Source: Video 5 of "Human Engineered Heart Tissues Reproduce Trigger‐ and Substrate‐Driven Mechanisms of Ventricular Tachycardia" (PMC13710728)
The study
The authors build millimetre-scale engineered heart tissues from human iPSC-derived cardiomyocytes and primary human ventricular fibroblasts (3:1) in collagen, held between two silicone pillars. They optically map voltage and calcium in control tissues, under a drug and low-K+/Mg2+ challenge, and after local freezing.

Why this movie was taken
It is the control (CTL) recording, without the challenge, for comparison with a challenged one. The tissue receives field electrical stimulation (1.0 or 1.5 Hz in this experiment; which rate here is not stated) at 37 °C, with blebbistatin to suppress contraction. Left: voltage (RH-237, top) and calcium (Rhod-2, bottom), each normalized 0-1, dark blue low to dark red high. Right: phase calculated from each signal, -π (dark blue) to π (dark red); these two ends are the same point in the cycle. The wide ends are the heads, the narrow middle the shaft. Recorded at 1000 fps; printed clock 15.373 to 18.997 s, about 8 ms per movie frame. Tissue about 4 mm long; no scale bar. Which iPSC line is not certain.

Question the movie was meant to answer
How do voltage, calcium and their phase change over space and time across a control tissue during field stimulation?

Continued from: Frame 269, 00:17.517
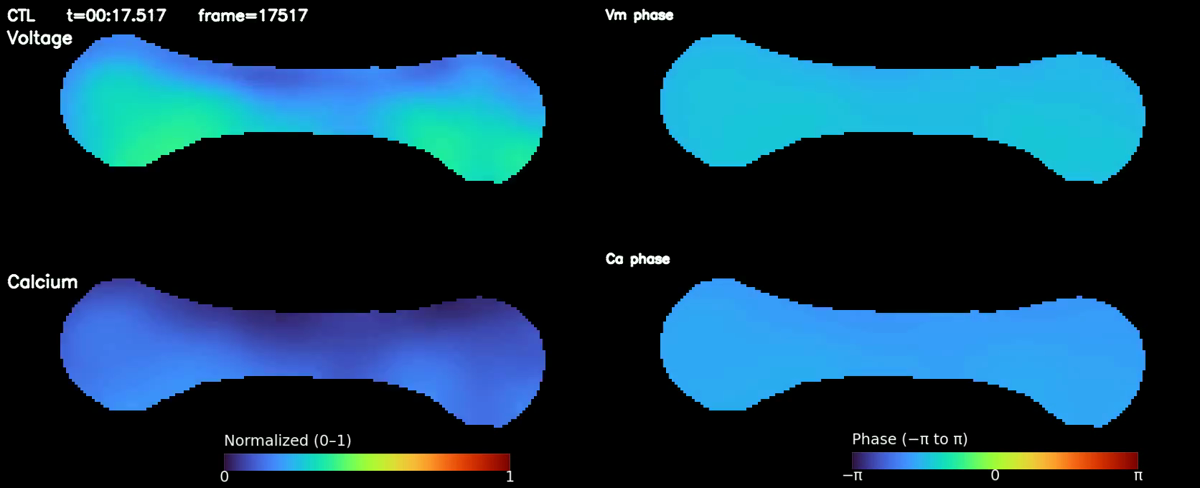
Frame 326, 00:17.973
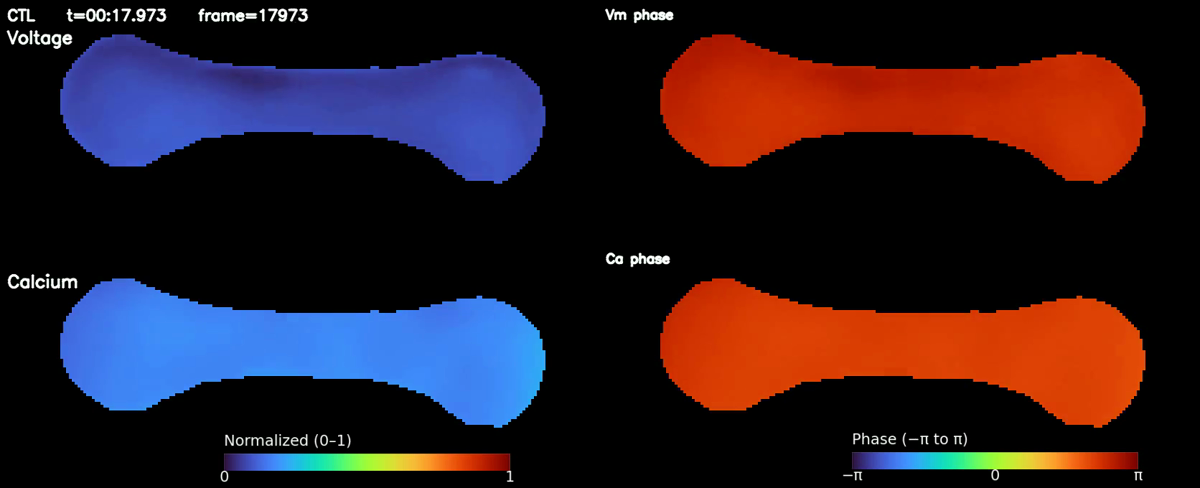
The myocytes complete a third beat like the two before it: voltage recovers first, calcium follows, and no second depolarization is visible. Voltage is about 0.65-0.85 at 17.597, 0.25-0.5 by 17.669 and 0.1 or less now; calcium is about 0.9, then 0.65-0.75, and now 0.15-0.2. The close match again argues against obvious alternans.

The leading sides of both heads fired first yet hold voltage longer than the late shaft margin: about 120-130 ms to half-recovery against 95. In other hearts, coupling to the activation wave shortens later action potentials by about 1 ms per ms of delay in rat and 0.3 in pig (PMC3792354). Here the slope is about 2.4 at half-recovery and steeper later, and the opposite head's late pocket is not as short, so a shaft-versus-head difference in channels, coupling or fibroblast content is likelier than late firing alone.

Calcium clears first at one head's outer end, where voltage falls earlier than on that head's leading side, and last in the opposite head, where voltage lingers. At half-recovery, clearance therefore partly follows repolarization, but the match nearly vanishes later; the shaft repolarizes first with only intermediate calcium decline, perhaps through local SERCA or exchanger differences. Both phases advance smoothly, without re-entry.

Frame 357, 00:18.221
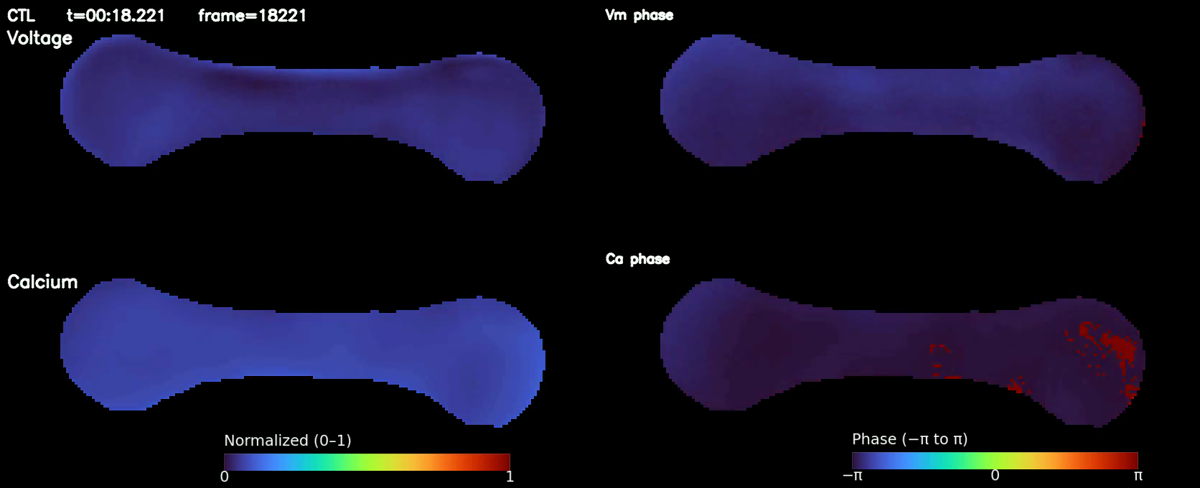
The myocytes finish recovering from the third beat and return to diastole with nothing firing. Calcium drains evenly from about 0.15-0.2 to below 0.1, as SERCA and the sodium-calcium exchanger probably remove the remainder, while voltage settles from about 0.1 to roughly 0.05. Neither rises again, so a third recovery passes without a visible delayed afterdepolarization or spontaneous calcium wave.

Voltage phase wraps first along the late-firing margin by 18.141, and by 18.181 persists mainly as an island on the leading side of each head. These are the regions that held voltage longest, which supports longer action potentials there, although low-amplitude tails weigh heavily on phase this late.

Calcium phase wraps from the head end that clears first, leaving scattered patches mostly in the opposite head by 18.221. This apparent sweep reflects staggered clearance, not conduction, and its boundaries join equivalent phases, so they are not re-entry. The timing nearly matches the previous cycle, so the regional differences in recovery look stable.

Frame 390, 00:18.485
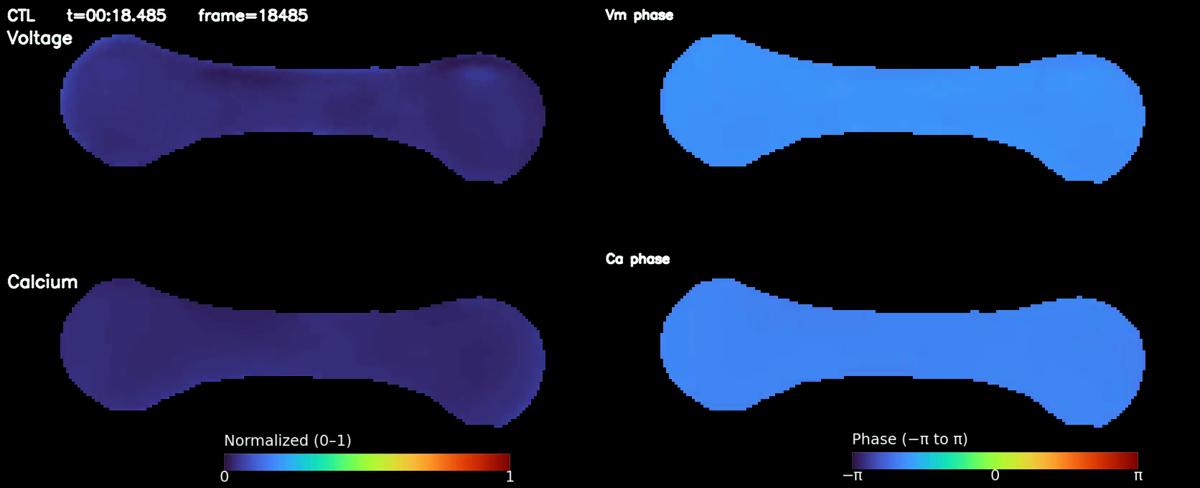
The myocytes complete a fourth quiet diastole, staying polarized and excitable while the last calcium leaves the cytosol. Calcium eases from about 0.1 to below 0.05 with no rebound, and slows as it nears baseline. That is expected as SERCA and the exchanger have less calcium to work on, until removal balances leak. Voltage hovers within about 0.05-0.1, without the steady climb a pacemaker drift would produce.

A faint raised patch on the late margin of one head flickers on and off without spreading or a matching calcium rise, much as before the second beat, so it is probably noise or an edge effect rather than a focus.

Recovery differences fade as every region reaches rest. The last calcium-phase patches have wrapped by 18.269, the voltage lag in the slow-recovering head is gone by about 18.445, and both maps are then nearly uniform. Calcium phase still trails, but by less. The tissue therefore enters the next stimulus without a visible carry-over of uneven recovery, which would otherwise favour block.

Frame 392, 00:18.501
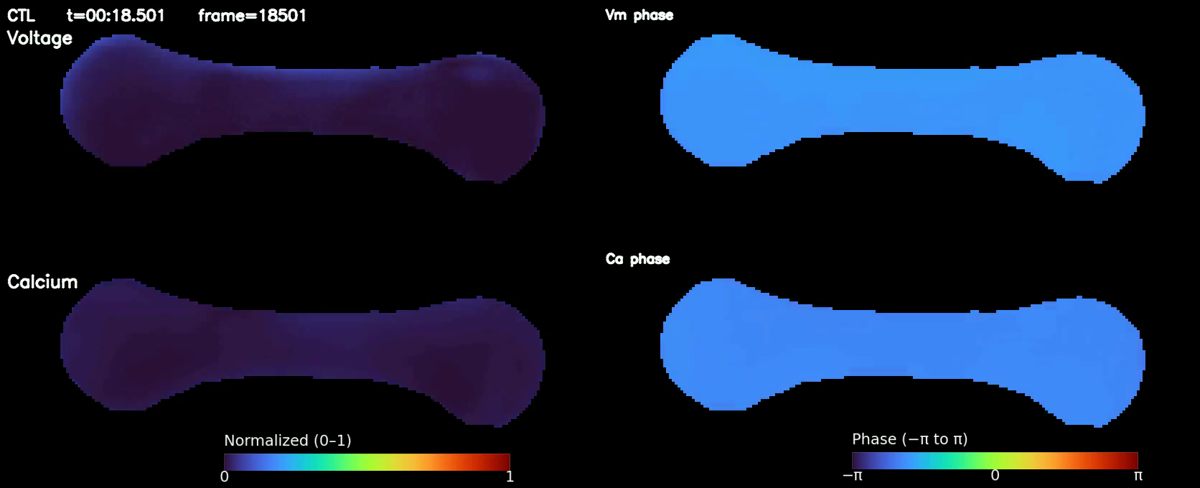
The myocytes reach the end of a fourth diastole without firing, still polarized and excitable in both heads and the shaft. Voltage and calcium sink from about 0.05 toward their floors, again one second after the previous dip, so another captured 1.0 Hz beat is probably imminent.

This dip shows its order more clearly. By 18.493 voltage has begun falling in the leading parts of both heads, and by 18.501 most of the tissue is at its floor while much of the late margin stays slightly higher. Calcium then sinks deepest inside the heads and less in mid-shaft. A dip that comes first where activation comes first, and in calcium after voltage, fits filter undershoot before each local upstroke better than a sudden potassium current or calcium removal. The raised late margin is therefore probably tissue not yet dipping, not an early focus.

Voltage phase is marginally ahead in one head's leading part, and calcium phase still trails almost uniformly.

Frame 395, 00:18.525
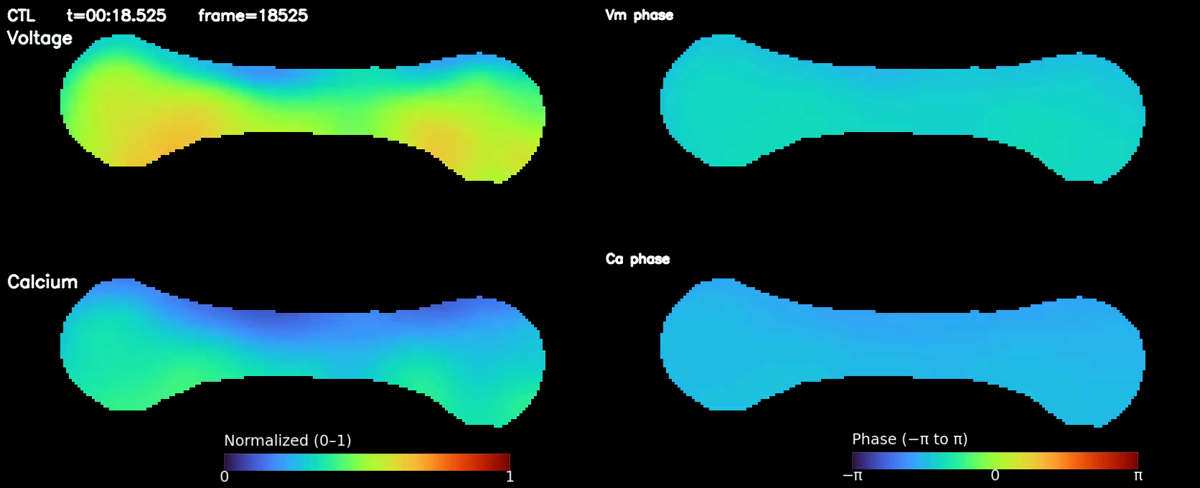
The myocytes fire a fourth captured beat one second after the last, again starting in both heads almost together. Voltage first lifts at 18.509 where each head narrows into the shaft on the leading side. These two sites reach about 0.3 by 18.517 and 0.6-0.65 by 18.525, when the leading side of the shaft is near 0.43 and the late shoulder only about 0.2-0.25. The raised late margin from 18.501 fires after the leading sites, confirming that it was not a focus.

In cardiac tissue generally, a field pulse depolarizes some tissue boundaries and hyperpolarizes others (PMC5366349), so one side and its curved corners leading could reflect electrode position, which is not known here. Gap junctions would then recruit the rest.

Calcium bottoms out in the shaft at 18.509, then reaches 0.3-0.4 at the leading sites, slightly above voltage 8 ms earlier. It therefore trails by a little less than one frame, as triggered sarcoplasmic release would, with crosstalk still possible. Both phases keep shallow gradients, without block or re-entry.

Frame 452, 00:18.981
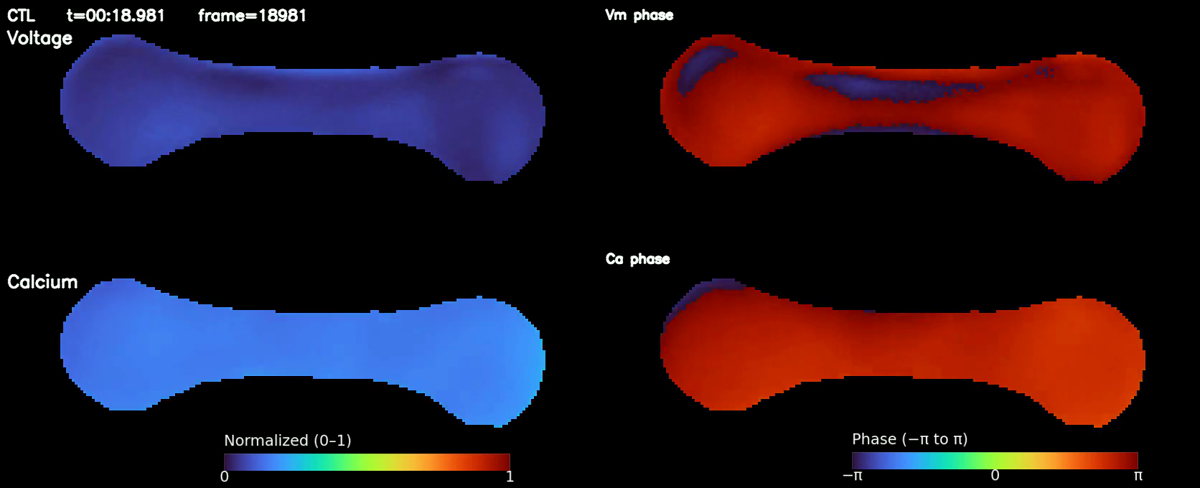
The myocytes complete a fourth beat and repolarize without a second depolarization, again clearing calcium more slowly than voltage recovers. By 18.605 the late shoulder has depolarized and is already recovering with its neighbours, so it was delayed, not blocked. Voltage falls to about 0.2-0.45 by 18.677, 0.1-0.25 by 18.749 and 0.05 now, while calcium goes from about 0.9 at 18.605 to 0.4-0.55 at 18.749 and 0.1-0.2 now.

The shaft's late margin again repolarizes early, and calcium clears from one head's outer end toward the other. Four matching beats support stable regional differences in channels, calcium handling or cell mix. Peaks have slipped slightly with each beat, calcium from about 0.96 to 0.89 and voltage from 0.97 to 0.90, and the upstroke's spread has grown from about 11 to 13 ms. This is a steady drift, not alternans; dye bleaching could explain the amplitudes.

Phase, however, starts wrapping about 150-230 ms earlier in the cycle than before, in both signals, although their levels match earlier beats. Recovery has therefore not sped up; the phase calculation probably distorts near the recording's end. The wrapped patches join equivalent phases, so they are not re-entry.

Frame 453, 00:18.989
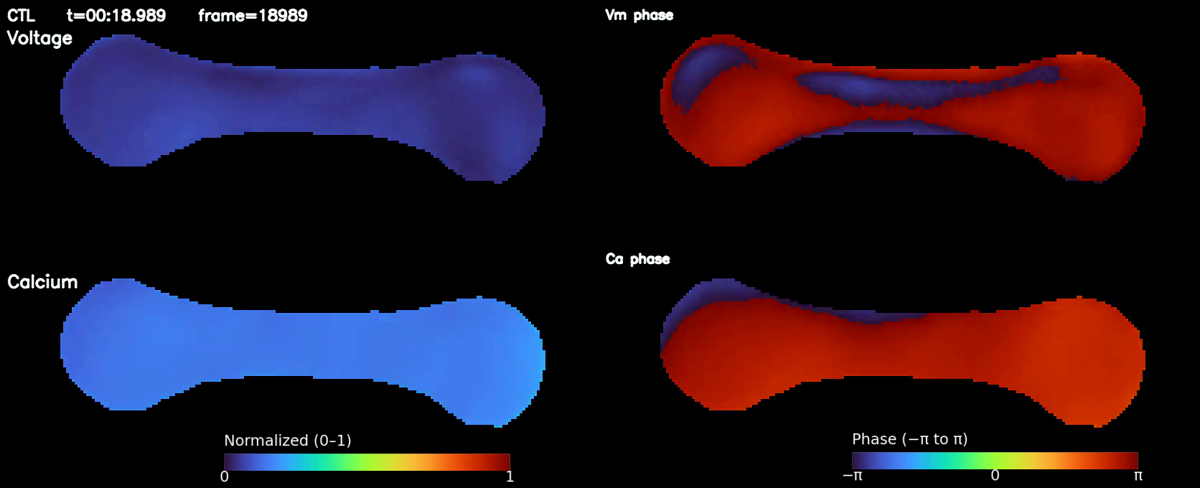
The myocytes are still in late recovery from the fourth beat and nothing fires in these 8 ms. Voltage stays at about 0.05, and calcium eases only slightly from 0.15-0.2, as SERCA and the sodium-calcium exchanger probably keep removing it. A faint voltage patch near the margin of the slow-clearing head has no calcium counterpart, so it is probably noise.

Phase wrapping spreads much faster than either signal changes: in voltage along both margins of the shaft and in the early-clearing head, and in calcium along that head's outer edge and onto the mid-shaft margin. With such shallow gradients, a small shared advance carries many cells past π, so this spread is not conduction, and the borders are not re-entry.

Calcium is now wrapping almost together with voltage, whereas in earlier cycles it wrapped clearly later and at lower levels. That supports distortion near the recording's end rather than faster clearance, although the familiar head-to-head order of calcium recovery persists.

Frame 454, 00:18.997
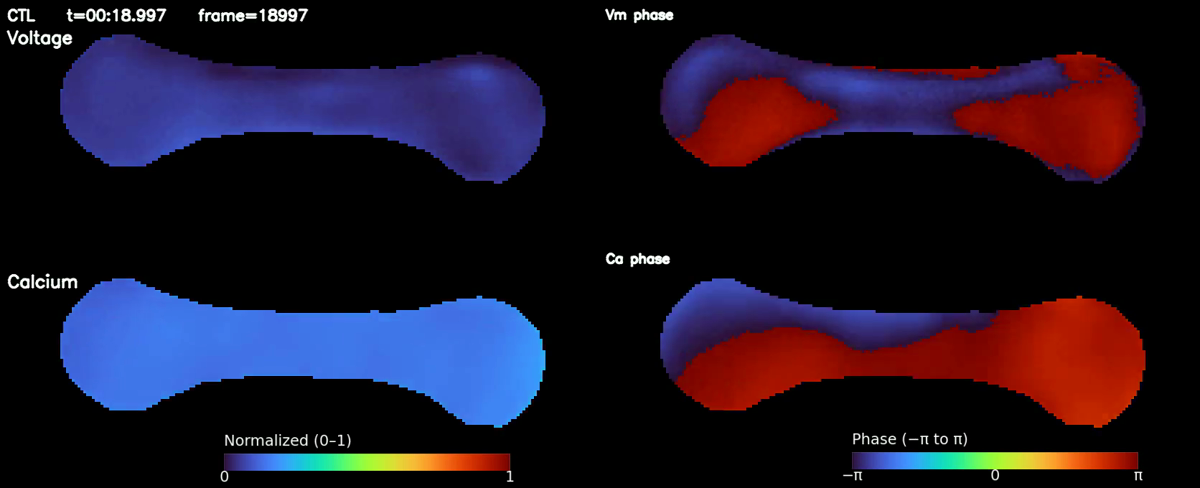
The myocytes end the recording still in late recovery from the fourth beat, with no new activation. Voltage holds near 0.05 and calcium near 0.1-0.2, so SERCA and the exchanger probably still have some calcium to remove. The next stimulus would be due about half a second later.

Only phase changes much. Voltage phase has wrapped across the whole mid-shaft and one head's outer end, leaving islands on that head's leading side and over most of the slow-recovering head. Calcium phase has wrapped over the late side of the early-clearing head and shaft, while the opposite head has not. The spread again reflects staggered recovery, exaggerated by the probable end-of-recording distortion. The ragged borders join equivalent phases, so they are not re-entry.

Overall, this control tissue shows four beats consistent with captured 1.0 Hz pacing: near-synchronous activation, calcium following voltage, and repeatable regional recovery differences several times wider than those in activation, without visible block, alternans or afterdepolarization.

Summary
The tissue works as one electrically coupled strip: human iPSC-derived cardiomyocytes depolarize, raise cytosolic calcium, repolarize and then clear the calcium, while blebbistatin suppresses contraction. Gap junctions and L-type calcium entry with sarcoplasmic release are known cardiac mechanisms, not resolved here. It rested from 15.373, then fired four beats, with upstrokes beginning near 15.51, 16.51, 17.51 and 18.51. This makes captured 1.0 Hz pacing the best explanation.

In each beat, voltage rose first along one long side of both heads, which fired within about 1 ms of each other, and a late shoulder and opposite-head margin followed by roughly 11-14 ms. Calcium repeated the voltage pattern about 6 ms later at half-rise. Voltage half-recovered about 115 ms after its upstroke, without a lasting plateau, and calcium after about 220 ms; calcium was still 0.1-0.2 about 470 ms after onset, probably because SERCA and the exchanger work more slowly. Diastole stayed quiet between beats. Peaks slipped a few percent per beat or less, a steady drift rather than alternation. The recording ends at 18.997 in the fourth recovery.

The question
The movie answers this clearly for the pattern and partly for the mechanism. Voltage and calcium rise almost together across heads and shaft (15.517-15.541, repeated near 16.517, 17.517 and 18.525), with voltage ahead. Recovery is repeatable but much more dispersed: regions reach 80% repolarization over about 100 ms, against 11-13 ms for activation (15.613-15.997 and later beats). Phase is nearly uniform at rest (15.373, 16.453, 17.501, 18.485), has shallow gradients during activation, and looks patchy only when staggered recovery crosses ±π. No point of phase rotation appears in any frame, whereas the challenged-tissue movie from the same study shows them in many. No block, alternans or afterdepolarization is visible. The 8 ms frame interval, filtering, normalization and possible crosstalk limit exact delays, and the final phase maps (18.981-18.997) are probably distorted. One control tissue cannot establish how the challenge changes it.

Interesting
First, the shaft and its late-firing shoulder repolarize early, while the leading sides of the heads hold voltage longer. Action potentials there differ by far more than activation does, so this widens the dispersion of recovery rather than cancelling it. Activation-linked shortening in other hearts is about 1 ms per ms or less (PMC3792354), here 2-8, and the late pocket on the opposite head is not as short. An intrinsic shaft-versus-head difference is likelier than late firing alone. I am fairly sure of the pattern, less of its cause. Reversed electrode polarity, point pacing from either end, and staining for connexin 43, potassium channels and fibroblasts would test it.

Second, calcium clears from one head's outer end toward the other in every beat, while the shaft repolarizes first yet clears at an intermediate rate. Local SERCA or exchanger activity may differ. I am moderately sure, since normalization hides amplitude. Ratiometric calcium imaging, caffeine pulses and partial SERCA inhibition would help.

Third, diastole stays silent for several hundred milliseconds, without steady pacemaker drift, although iPSC-derived myocytes often beat spontaneously. They may be relatively mature, or simply overdriven by pacing. My confidence is low; stopping stimulation and recording the pause, with and without HCN block, would distinguish these.

